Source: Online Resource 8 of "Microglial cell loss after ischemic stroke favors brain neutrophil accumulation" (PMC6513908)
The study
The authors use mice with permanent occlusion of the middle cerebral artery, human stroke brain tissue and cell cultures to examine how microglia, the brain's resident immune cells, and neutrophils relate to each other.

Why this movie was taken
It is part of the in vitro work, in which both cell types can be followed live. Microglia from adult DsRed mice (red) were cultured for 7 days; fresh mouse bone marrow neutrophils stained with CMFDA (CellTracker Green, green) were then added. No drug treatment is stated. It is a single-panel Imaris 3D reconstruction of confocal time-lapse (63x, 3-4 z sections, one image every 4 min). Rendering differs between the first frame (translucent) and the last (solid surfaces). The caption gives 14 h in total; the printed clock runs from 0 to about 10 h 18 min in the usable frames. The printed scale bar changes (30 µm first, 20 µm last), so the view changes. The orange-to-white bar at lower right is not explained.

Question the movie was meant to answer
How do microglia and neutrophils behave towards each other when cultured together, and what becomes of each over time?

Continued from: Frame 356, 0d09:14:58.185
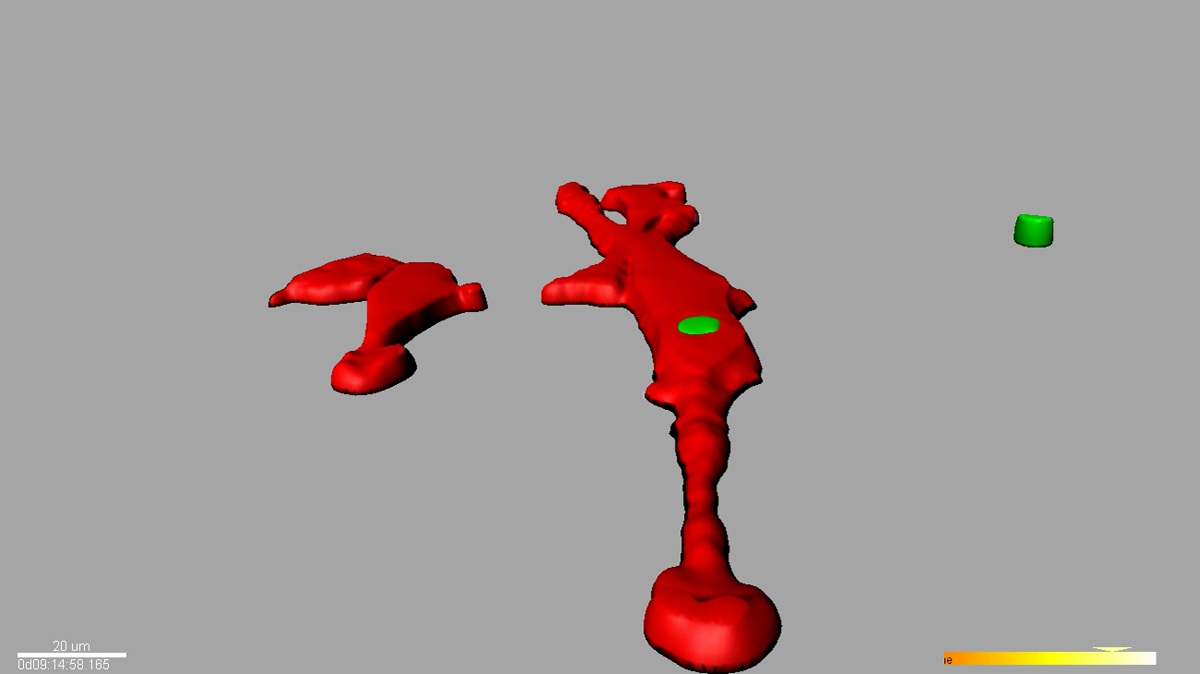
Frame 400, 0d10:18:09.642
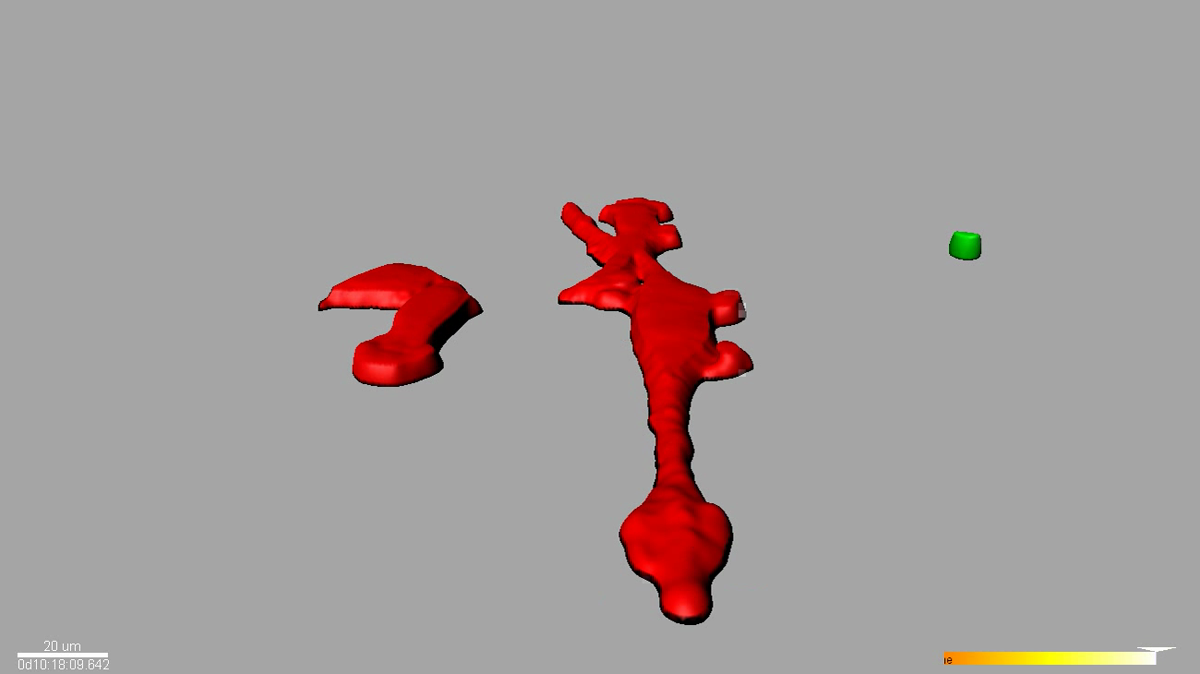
The larger microglia's second neutrophil now also fades from its surface, and the microglia goes straight back to probing. The CMFDA patch is still exposed at about 9 h 20 min, gone by about 9 h 25 min, and does not return by 10 h 18 min. As with the first neutrophil, this comes within minutes of burial in the cell body. Membrane closing over the cargo would hide it, and so would rapid loss of dye in a new phagosome, as the fluorescence view suggested for the first; the solid surface cannot tell them apart.

The process tip collapses from a broad pad into a lobed column at about 9 h 44 min, respreads within five minutes, then narrows to a blunt nose by 10 h 18 min, while two lobes push from the body's flank. Such cycles suggest that actin remodelling and adhesion survive two meals. The shorter microglia likewise shrinks and rebuilds its foot.

The lone neutrophil is not detected again after 9 h 10 min. The distant neutrophil stays about 7 µm across and untouched; its apparent shrinkage is zoom. Neither microglia reaches toward it, so the visible captures remain limited to neutrophils already in contact.

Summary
Microglia are phagocytes that use actin-driven membrane to probe, hold and enclose other cells. Here two microglia bury three neutrophils, all already in contact at time zero; a third microglia lies at the edge. The shorter microglia overlaps its neutrophil at 19 min, loses it to its flank from about 1 h 10 min to 2 h 45 min, then encloses it again by about 2 h 50 min. The larger one tethers two neutrophils on a long process. The first travels to the cell body and sinks in between 3 h 24 min and 4 h 13 min. A cut view then shows one neutrophil inside each microglia, the shorter cell's already the smaller, and both surface patches are gone by about 4 h 32 min. A cup around the second neutrophil at about 4 h 42 min opens within five minutes; that neutrophil reaches the cell body at about 9 h 05 min and is gone from the surface by 9 h 25 min. Both microglia remain active at 10 h 18 min.

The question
The movie answers the first half fairly clearly and the second only partly. Microglia hold touching neutrophils and then engulf them: the first frame shows contact, and the 4 h 13 min cut views place neutrophils within microglial profiles with DsRed beneath them. A crawling neutrophil that passes nearby and a distant one are not caught. Microglia keep remodelling through 10 h 18 min, so uptake does not visibly harm them. Neutrophil fate is hidden by the solid surfaces, but fluorescence of the same field (Online Resource 9) shows the first two meals losing CMFDA inside their hosts, one by shrinking, the other leaving a DsRed-free cavity, while a distant free neutrophil stays bright. That fits acidification or digestion but proves neither. The lone neutrophil also fades without contact. Without a viability marker, we cannot say whether targets were alive. Two microglia give no uptake frequency.

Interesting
First, the larger microglia's neutrophils were buried at the cell body after moving along its process. The first covered about 44 µm at 0.9 µm per minute; for the second the process first shortened, then regrew. Cytoskeletal transport may deliver cargo to where membrane and lysosomes are plentiful, as in zebrafish microglia, which carry phagosomes to the cell body (PMC9674339). I am confident of the movement, less so that it was hauling, not crawling. Labelled actin and centrosomes, myosin and dynein inhibition, and immobilised neutrophils would test this.

Second, capture was reversible, with one neutrophil exposed again and one cup abandoned. The fluorescence view confirms the first reversal, so confidence there is high; aborted cups are also known in zebrafish (PMC9674339). The microglia may need sustained "eat-me" signals, or a live neutrophil may resist. Annexin V and a death dye would help.

Third, a first meal did not stop a second, about five hours later, in line with zebrafish microglia, which engulf one target at a time (PMC9674339). The larger microglia may first need to process its cargo, since the first cavity had filled in hours before. Confidence in the second uptake is fairly good, because that neutrophil was followed from process to cell body; the reason for the delay is a guess. pH-sensitive and lysosomal labels would track each meal.

